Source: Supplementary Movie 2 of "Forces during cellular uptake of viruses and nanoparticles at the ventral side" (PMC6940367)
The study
The authors fix reoviruses or virus-sized gold nanoparticles to glass that also carries the adhesion peptide cRGD, seed cultured cells on top, and film what happens to the particles on the lower (ventral) side of the cells.

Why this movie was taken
It is a control for the role of metalloproteases, which might degrade the neutravidin linking virus to glass. U373 cells were seeded on glass with reovirus held by biotin-neutravidin; the metalloprotease inhibitor GM6001 (25 µM) was added after 30 min. Confocal time-lapse. Left: transmitted light, cells. Right: same field, Alexa647-labelled reovirus, inverted contrast (particles dark on white). The printed clock runs from 00:00 to 04:00 h; whether its zero is seeding or the start of imaging is not stated, nor is the frame interval for this movie. Scale bar 10 µm.

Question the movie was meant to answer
Does the pattern of surface-bound virus particles change over time, under cells or away from them, and does it behave differently before and after the inhibitor is added?

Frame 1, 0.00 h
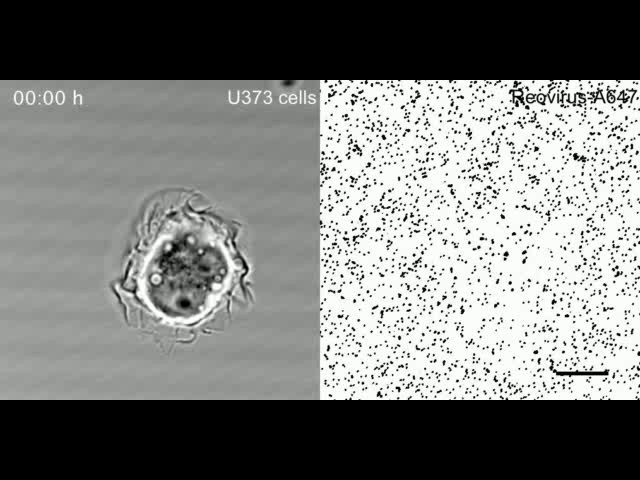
A U373 astrocytoma-derived cell is settling onto glass carrying two kinds of ligand: cRGD, which engages αv-class integrins, and reovirus tethered through biotin-neutravidin. In spreading cells generally, actin polymerisation pushes out a lamella, integrins bound to RGD anchor it, and actomyosin pulls on those anchors. A virus that binds ventral receptors could be loaded by the same forces, so a particle might be dragged or torn from its tether, or taken up. Alternatively, cell-surface or secreted metalloproteases might cut the neutravidin and free it. GM6001 blocks these enzymes, so virus displacement that persists under the drug would argue against proteolysis and leave force as the likelier cause.

Here the cell is in early spreading. Its body is still thick and rounded, about 17 µm across with a strongly refractile rim, while ruffles, folds and short spikes ring it and a thin lamella extends on one side. The vesicles inside are probably vacuoles or endosomes. Labelled reovirus is scattered over the whole field, but it is about a third less dense beneath the cell than outside, and the sparser area roughly follows the cell. Some particles may therefore already have been removed during attachment, before filming began, although uneven coating is not excluded by one frame. The particles away from the cell will serve as the internal reference for tether stability.

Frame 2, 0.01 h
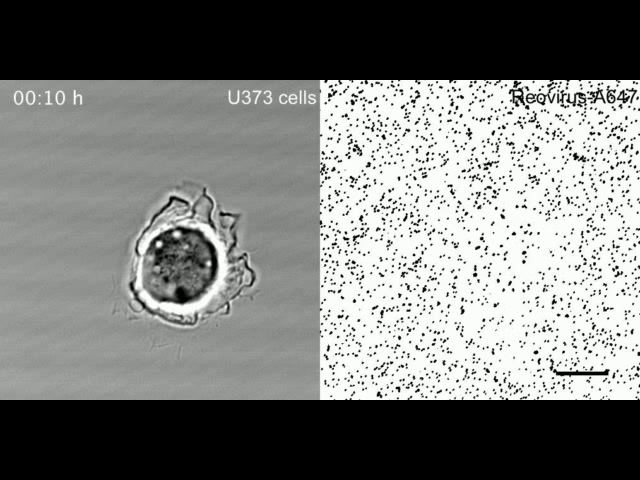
Over the ten minutes on the printed clock, the U373 cell remodels its edge instead of spreading steadily. On the lower left it has drawn in its spiky margin, while broader, sheet-like ruffles now fold out along the top and right flank. Faint fibres remain on the glass beyond the withdrawn edge, close to where spikes stood before. They are probably retraction fibres, membrane still held at adhesions, which would mean the cell already grips the surface and pulls on it. Actin polymerisation probably drives the ruffles, and local actomyosin contraction or weak adhesion the withdrawal. The cell body looks rounder with a thicker refractile rim, though a focus shift could contribute.

The cell is already moving virus. About a fifth of the reovirus spots beneath it have left their positions, against roughly one in twenty far away, and new spots have appeared elsewhere under the cell. Most of the particles are relocated, not lost, so there is no cleared zone yet. The confinement of this change to the footprint points to the cell, while the stable distant field shows the tethers hold by themselves. If clock zero is seeding, this is still before GM6001, giving a pre-drug baseline of active displacement.

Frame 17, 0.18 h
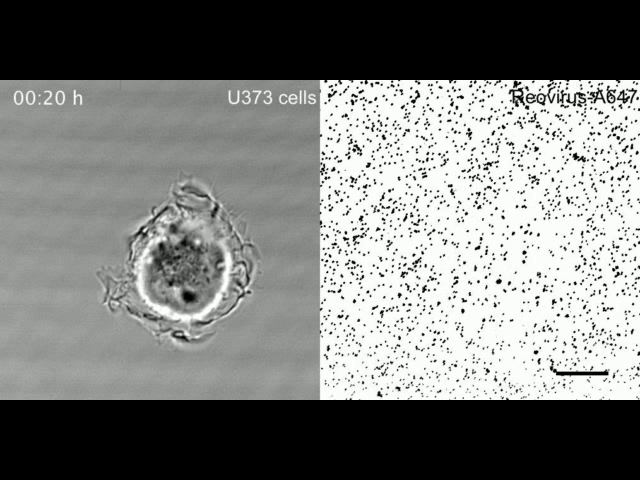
The U373 cell has returned to net spreading between 00:10 and 00:20. Its refractile rim has thinned and nearly vanished along the upper side, where granular cytoplasm now reaches out toward the edge, so the body is probably flattening, though a focus shift may add to this. The broad ruffles have given way to lower folds around the whole margin, with fine, filopodium-like spikes at the upper right. At the lower left the cell pushes a new protrusion over ground it had just vacated, near the retraction fibres. Residual adhesions there may have guided it, with actin polymerisation now outpacing contraction.

Beneath this contact area the cell keeps displacing virus: about a quarter of the reovirus spots under it shift within these ten minutes, compared with about a tenth far away. Of the spots it covered at 00:00, about 70% still hold their places, against 90% in the distant field. Their number beneath the cell falls only slightly, so displacement precedes visible clearing. Particles look fainter along the lower field, including far from the cell, so that fading is more likely focus than removal. Pulling is one explanation for the displacement; proteolysis and uptake are still open.

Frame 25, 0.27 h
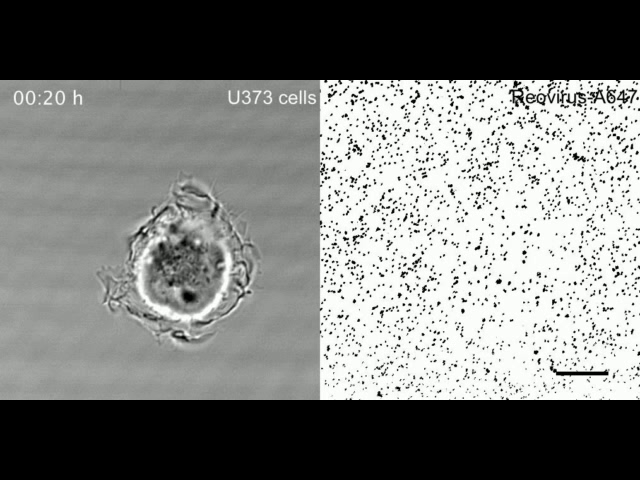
Nothing new can be read from the cell or the virus here. The printed clock stays at 00:20, and the U373 cell keeps the same ruffles, spikes and lower-left protrusion while the reovirus particles hold the same positions. This is the same recorded time point held on screen, so the stillness is not evidence that spreading has paused or that the tethers resisted pulling.

The clock readings so far (00:00, 00:10, 00:20) suggest one image about every ten minutes, which limits what the movie can resolve. In other spreading cells, ruffles and filopodia typically turn over within minutes, so the earlier withdrawal and re-extension of the edge may be snapshots of several unseen cycles rather than one slow movement. Lasting displacement or loss of virus should still be detectable, because it would accumulate between images, but the path of a dragged particle may be missed.

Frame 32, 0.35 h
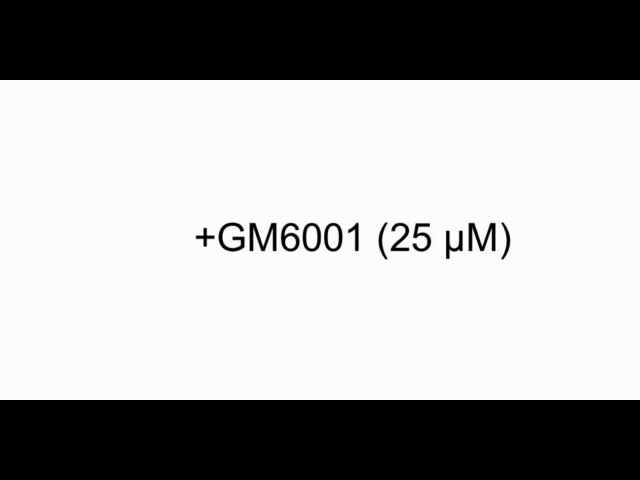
GM6001 now enters the system: this card shows neither cell nor virus, but its place after the 00:20 image makes all the spreading seen so far pre-drug. That settles the earlier doubt about the baseline, and with drug addition at 30 min it suggests the printed clock starts near seeding, though this is not proven.

GM6001 is a hydroxamate that binds the catalytic zinc of matrix metalloproteases and several ADAMs, so both secreted and membrane-bound enzymes should be inhibited soon after it reaches the medium. It should not directly block actin polymerisation, myosin or integrin-cRGD binding, and it spares serine and cysteine proteases. It also cannot reverse cuts already made. That matters here, because about three in ten of the reovirus spots beneath the cell had already left their starting places before the drug, so some pre-drug cleavage cannot be ruled out for those.

If metalloproteases free the virus, displacement beneath the cell should now stop. If force does, it should continue wherever the ventral membrane is in contact, while distant particles remain.

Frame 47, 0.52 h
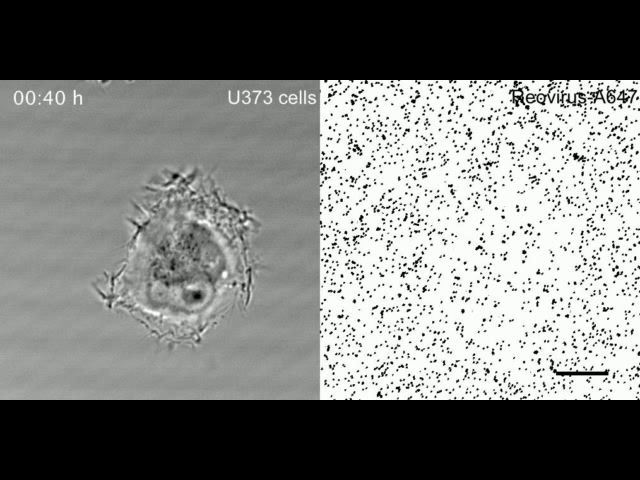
The U373 cell keeps spreading after about ten minutes in GM6001, if the clock starts at seeding, so inhibiting metalloproteases has not stopped protrusion. Its body looks flatter: the internal granules and rounded compartments are easier to see, and a broad, thin margin surrounds them. Short spikes and folded ruffles ring that margin, clustered at the top, along the right flank and at the lower-left corner where the cell had been extending. Actin polymerisation probably still drives this edge, with integrins on cRGD holding it. Spikes all round suggest the cell is exploring without a committed front.

The cell has begun to thin reovirus behind its upper-right margin, where spot number falls by about a fifth since 00:20, and about a quarter of all spots beneath it have shifted against 7% far away. Spots vanish mainly nearer the edge and new ones appear deeper under the body, as inward pulling would produce, though no path is resolved. The whole footprint stays sparser than its surroundings but is not emptied. Particles look crisp across the field, probably from refocusing. Because this twenty-minute step spans the drug addition, it cannot tell how much happened with metalloproteases inhibited.

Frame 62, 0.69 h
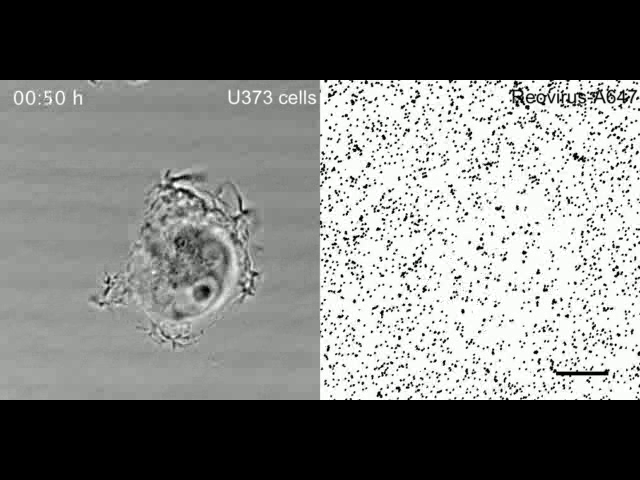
The U373 cell reorganises its margin under GM6001, replacing spikes around the whole edge with a few active patches. The upper-left spikes have gone and that flank has pulled inward. At the top and upper right, the cell now raises longer folds and an arched, loop-like ruffle. The lower-left and lower clusters persist, with the edge beside them drawn in, as expected if adhesions pin a few points while actomyosin tension retracts the membrane between them. Actin assembly probably drives the new ruffles, so both protrusion and retraction continue with metalloproteases inhibited. Compression blur on the left flank could hide fine spikes.

Virus displacement also continues in the drug. In this ten-minute step, the first that lies wholly after GM6001, nearly a fifth of the reovirus spots beneath the cell leave their places, against about 4% in the distant field. The upper-right thinning deepens only slightly, so most of this is relocation within the footprint. The pace is somewhat below that of the pre-drug steps, which could mean that the loosest particles have already gone or that an inhibited enzyme contributed a part; one cell cannot separate these. A few spots under its upper part may be slightly larger, but this is too slight to call clustering.

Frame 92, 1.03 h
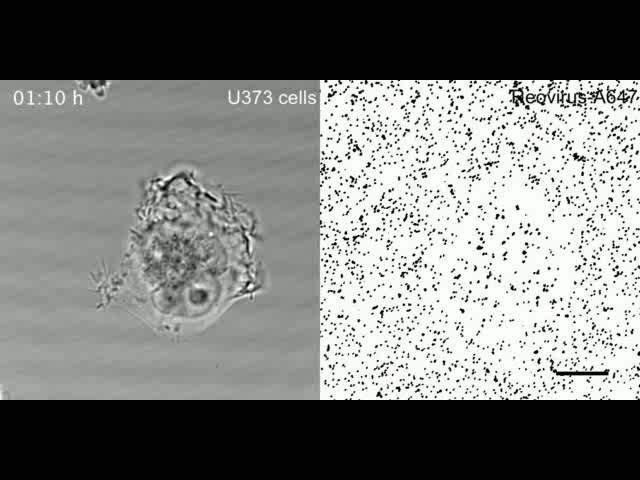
The U373 cell is clearing virus from part of its footprint despite GM6001. Beneath its upper-right part, behind the ruffled margin, only about 60% of the reovirus spots present before the drug are left, while fewer, coarser spots remain nearer its centre. The right flank has thinned less. About a fifth of the spots under the cell still change place every ten minutes, against about 6% far away, so general tether failure or bleaching is unlikely. Some sparseness was there from the start, but it has deepened under the cell. Inward pulling by retrograde actin flow and actomyosin, gathering particles into clusters, would fit. Uptake or an uninhibited protease remains possible, and no single particle's path is resolved.

Meanwhile the cell flattens further as its refractile rim fades. The lower spikes largely give way to a thin, smooth edge stretched between the lower-left spike cluster and the right flank, probably tensed membrane between adhesions. Along the top, filopodium-like spikes have come and gone within ten-minute steps as folded ruffles replace them, so actin-driven protrusion remains active.

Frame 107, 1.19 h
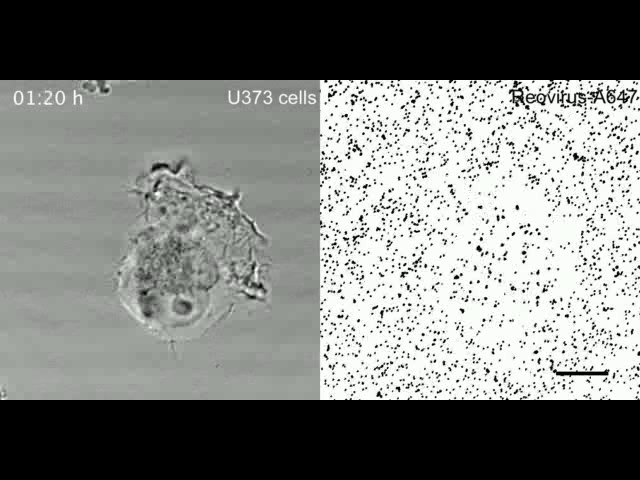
The U373 cell is breaking its symmetry under GM6001, with a front forming on its upper right and a smoother flank opposite. The spiky cluster at the lower left has been withdrawn, and that edge is now a rounded, thin margin. Adhesions there probably released, letting actomyosin tension pull the membrane in. On the upper right, the crowded ruffles have opened into a flatter, granular lamella bordered by a long ruffled edge, while the lower-right cluster persists, probably as an anchor. Actin assembly is now probably concentrated on this side.

The sparse reovirus zone lies beneath this lamella and looks slightly emptier, with coarser spots left toward the cell centre. Spatial overlap with the active front favours actin-driven inward pulling, although no particle path is resolved and uptake remains possible. The vacated lower-left ground is also thinned: virus is still there, but only a little over half of its original spots keep their places, so displacement was not confined to the front. Distant particles hold their positions, so the tethers remain generally stable.

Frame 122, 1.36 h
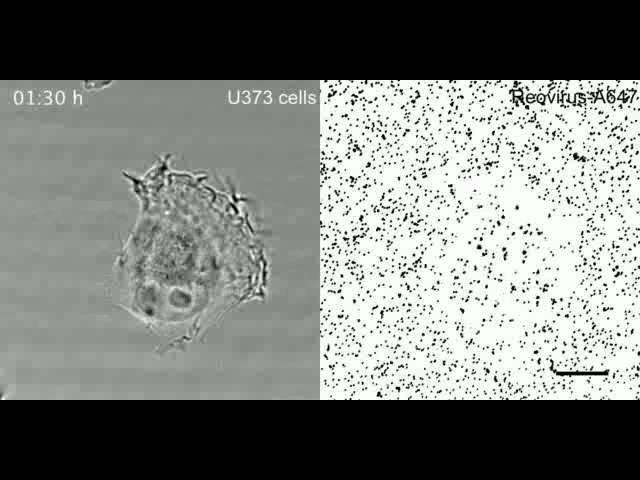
The U373 cell has consolidated its right-hand lamella under GM6001. The lower-right cluster, previously separated from the upper ruffles by a gap, is now part of one continuous, spiky arc running down from the top, with granular cytoplasm filled in behind it. Actin assembly along the whole arc, anchored by integrin-cRGD adhesions, would do this. The left flank is drawn straight below an upper-left spike cluster, probably by tension between adhesions. The lower margin, smooth ten minutes ago, now puts out a thin, folded protrusion, so my earlier reading of a single front was too firm: polarity is still only partial.

The reovirus-poor zone persists beneath the upper-right lamella and extends further under the right flank. Near the centre about half of the original spots hold their starting places while others come and go around them, so the virus there is partly anchored and partly mobile. Clearing continues slowly, with about a sixth of spots under the cell changing place in ten minutes against 7% far away. Virus remains under the new lower protrusion and away from the cell. Uptake and pulling remain unseparated.

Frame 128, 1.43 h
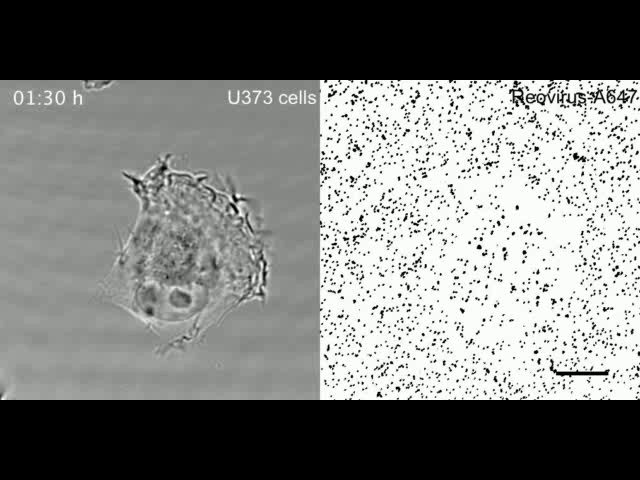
The U373 cell has not moved on: the printed clock is still at 01:30 and the reovirus particles hold identical positions, so this is the same time point and says nothing new about clearing or tether strength.

The image is rendered more sharply, however, and this changes the reading of the cell's rear. Fine spikes project from the left flank, and faint fibres with a thin membrane web fan out at the lower left, where compression had hidden them. They are probably retraction fibres or thin protrusions still held by integrin-cRGD adhesions, with concave edges under actomyosin tension between them. This corrects my earlier view that the lower-left adhesions had simply let go and left a smooth margin: some probably remained attached. The cell therefore grips the glass on several sides. Virus has been displaced on more than one of them: the upper right has kept only about three in ten of its original sites and the lower left just over half, whereas distant glass keeps about nine in ten. The difference may reflect how long and how actively lamella covers each place, though particle pulling and uptake remain unseparated.

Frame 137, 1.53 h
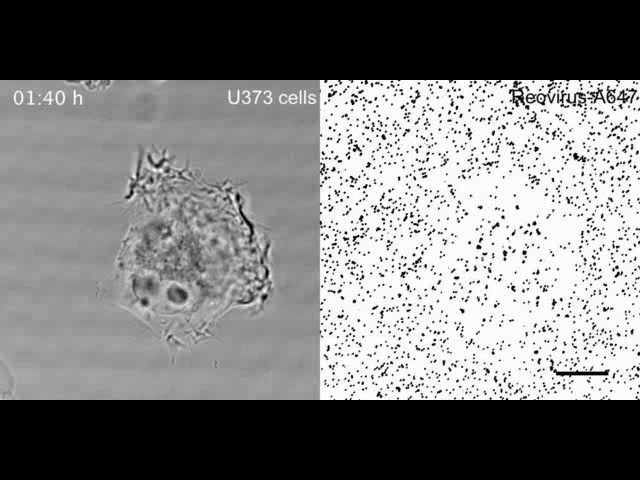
The U373 cell is spreading at several points of its margin under GM6001, filling the gaps between adhesions with new lamella. At the bottom, a thin sheet now joins the folded protrusion to the lower-left edge and ends in filopodium-like spikes, so the cell probably built outward from attachments it already held. Longer spikes rise from the upper-left cluster, and the straight left flank now bulges outward, suggesting protrusion has locally overcome edge tension.

The smooth oval near the lower left, about 13 µm wide with dense bodies inside, is probably the nucleus with nucleoli, correcting my earlier vacuole reading of these compartments.

Beneath the upper and right lamella the reovirus-poor band persists, while the coarse spots inside it have rearranged around the cell centre. Inward gathering would explain this, but ten-minute steps hide each spot's path, and some could be internalised virus moving with vesicles. Particles remain under the lower protrusion and the rear, and the distant field is stable, so removal still looks local to the cell.

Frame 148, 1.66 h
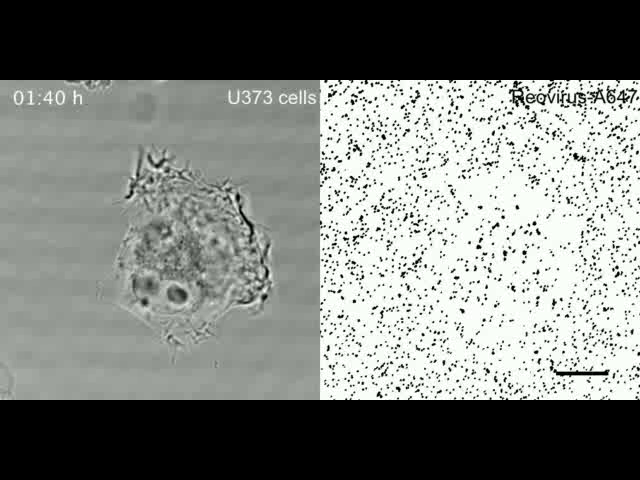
The U373 cell and the reovirus have not advanced: the printed clock stays at 01:40, and the spikes, ruffles and particles all hold their positions. This is the same recorded time point, so it is no evidence of a pause in spreading or clearing under GM6001.

The held image does show where the remaining virus sits. The coarser spots lie mostly beneath the granular cytoplasm, between the probable nucleus and the virus-poor right lamella, while finer particles persist under the left flank. Retrograde actin flow in other spreading cells typically slows toward the cell body, so particles carried inward could collect there. Endosomes often gather near the nucleus too, so internalised virus would give a similar arrangement. Position alone therefore cannot separate dragging on the ventral surface from uptake.

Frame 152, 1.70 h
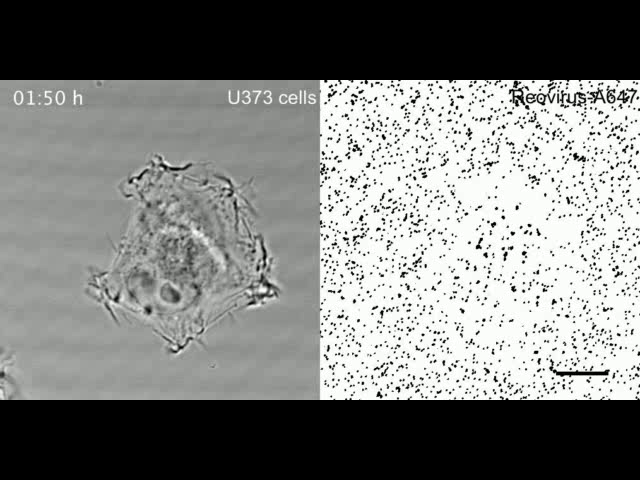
The U373 cell is pulling itself into a tensed polygon under GM6001, with spiky or ruffled corners joined by straight or concave edges. At the lower left it has built a prominent spiky protrusion where the fine fibres and membrane web lay, which supports the idea that adhesions persisted there. The bulging left flank has straightened, so protrusion won there only briefly. The long upper-left spikes have given way to folded ruffles.

Behind the right-hand edge, the granular lamella has become smoother and thinner, and a curved refractile boundary now separates it from the granular cell body. This is probably a thickness step where organelles are held back, perhaps along actin arcs.

The reovirus-poor zone beneath the upper and right lamella persists and looks slightly emptier, while most coarse spots sit near or inside that boundary. In spreading cells, lamellar actin flow converges around there, so inward dragging would fit, though uptake is not excluded. Under the new lower-left corner some virus remains, but only about half of the spots there at the start still hold their places. Distant particles hold their positions.

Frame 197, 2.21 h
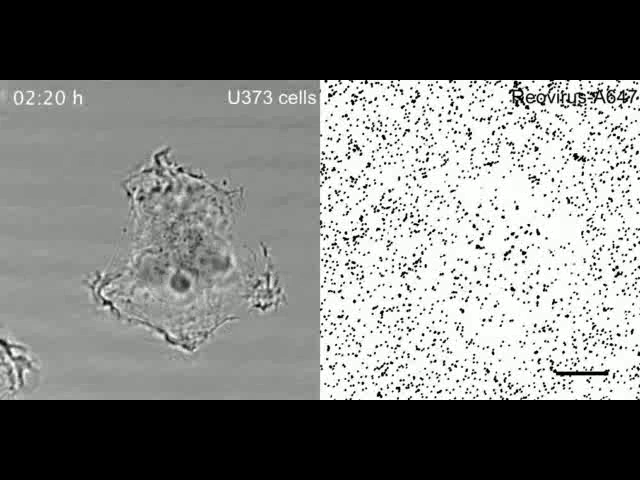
The U373 cell is giving up much of its right lamella under GM6001 while building a broader one at the bottom. The right margin was still an arc at first, then thinned. In the last ten minutes it drew in toward the cell body, leaving the lower-right spiky cluster almost isolated. Actomyosin tension probably peeled back membrane between adhesions while that corner stayed anchored, though very thin membrane could still bridge the gap. Below, the edge from the lower-left corner to the bottom tip became one long ruffle, so protrusion has shifted; the right-hand front I called consolidated was temporary.

The reovirus-poor patch remains where the lamella withdrew. Particles were therefore probably removed from the glass, not merely hidden by overlying cytoplasm. The gap under the lower lamella is not a product of that new lamella: much of it was already present before the drug, and it has changed little. By contrast, virus beneath the lower-left corner is thinning into a second gap. Under the upper part of the cell a few small spots reappear at new places at 02:20, so displaced particles are still moving. Coarse spots remain beneath the granular body, and the distant field is stable. Metalloproteases look unnecessary for this clearing, but dragging and uptake remain unseparated.

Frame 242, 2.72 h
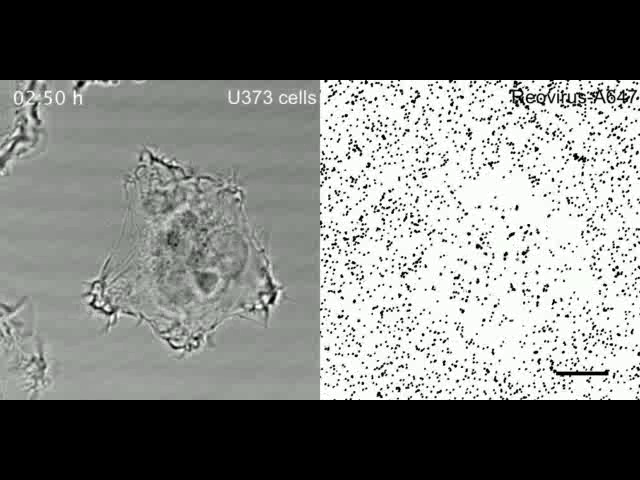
The U373 cell went through a full retract-and-return cycle on its right side under GM6001. By 02:30 its margin had collapsed into rounded, bleb-like knobs and fine fibres, though defocus may exaggerate the knobs. At 02:40 only a thin spiky remnant was left where the lower-right cluster had been. By 02:50 the cell had rebuilt a corner there, joined to the body by new lamella. Residual adhesions probably guided actin-driven regrowth, and the concave edges between corners, with straight fibres along the left flank, suggest restored actomyosin tension. The dense body inside changed from round to wedge-shaped between rounded compartments, so my nucleus and nucleolus reading is less certain.

Reovirus did not return to the cleared right-hand glass while the lamella was away, which strengthens the case for real removal. The main new loss is at the corners: beneath the lower-left corner the number of spots falls by nearly half within twenty minutes and a hole opens, and the lower-right corner also thins. These are the places where spiky, tensed adhesions were concentrated, so pulling there is plausible. Coarse spots stay central and distant particles stable. Clearing continues with metalloproteases inhibited, but dragging and uptake remain unseparated.

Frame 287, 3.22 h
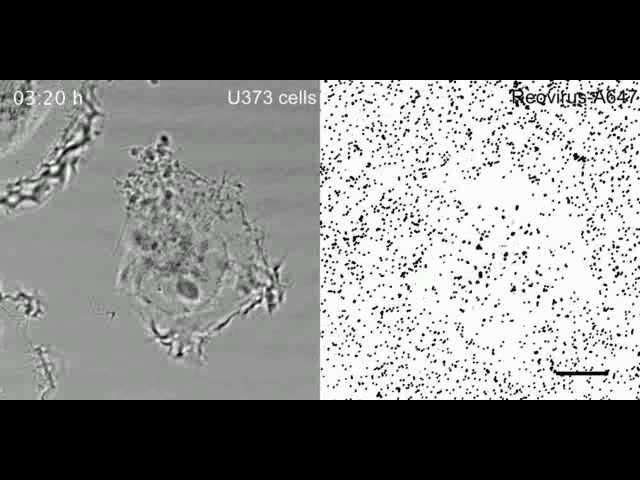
The U373 cell is giving up its lower-left corner and shifting protrusion to the bottom and right under GM6001. By 03:00 the bottom tip had withdrawn, leaving fine fibres. By 03:10 the lower-left corner had become a beaded remnant held by one thread, and ten minutes later only traces stayed on the glass. Adhesions there probably failed under actomyosin tension while the lower-right corner held. From that anchor the cell then rebuilt a broad, ruffled lamella downward, probably by actin assembly. The top has turned beaded, through local retraction or blebbing, though focus may contribute. An oval compartment with one dense body now looks like nucleus and nucleolus, reviving that reading.

Reovirus beneath the upper-right and right lamella has thinned a little further, joining the gaps into a near-continuous arc around the coarse central spots. The vacated lower-left corner leaves a hole with only about a third of its original number of spots, and no virus refills it, so removal there was real too. A neighbour is spreading in from the upper left, and behind its advancing edge spots have begun to leave their places, about 15% since 02:50 against about 5% in the distant field. Displacement is thus a general effect of lamellar contact in the drug; dragging fits, and uptake remains possible.

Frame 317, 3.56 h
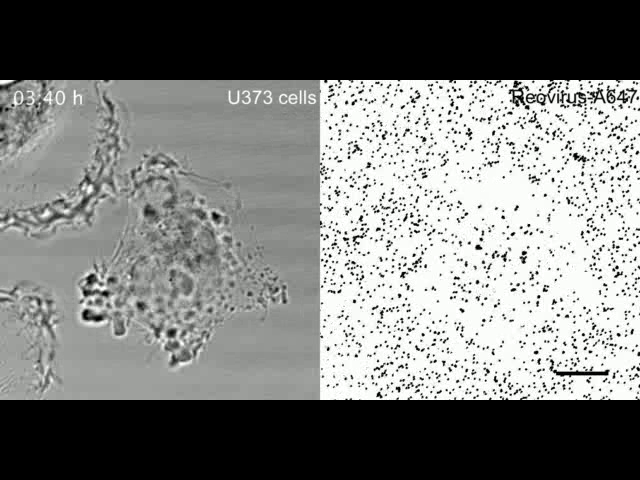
The U373 cell swings from protrusion back to contraction under GM6001. By 03:30 it had rebuilt a spiky lower-left corner where only traces remained, so some adhesions there probably survived to guide regrowth. Meanwhile its upper-right lamella drew in, leaving a thin fibre running up from the lower-right anchor. Ten minutes later the lower-left corner was a cluster of dark, rounded knobs and the lower-right anchor had broken into beads. High actomyosin pressure probably made these knobs as blebs, though focus may exaggerate them. At the top, beads left by withdrawal gave way to a new ruffled lamella, almost touching the advancing neighbour.

Reovirus stays sparse beneath the upper-right area just exposed, again supporting real removal. Some central spots look fewer and coarser, as if particles are merging. Dragging into aggregates or gathering in endosomes would both do this, and focus may add to it. The reoccupied lower-left corner stands on ground that is already largely cleared, and virus does not return to it. Behind the neighbour's edge about a quarter of the spots have now left the places they held at 02:50, while nearly all distant particles hold, so a second cell is displacing virus in the drug.

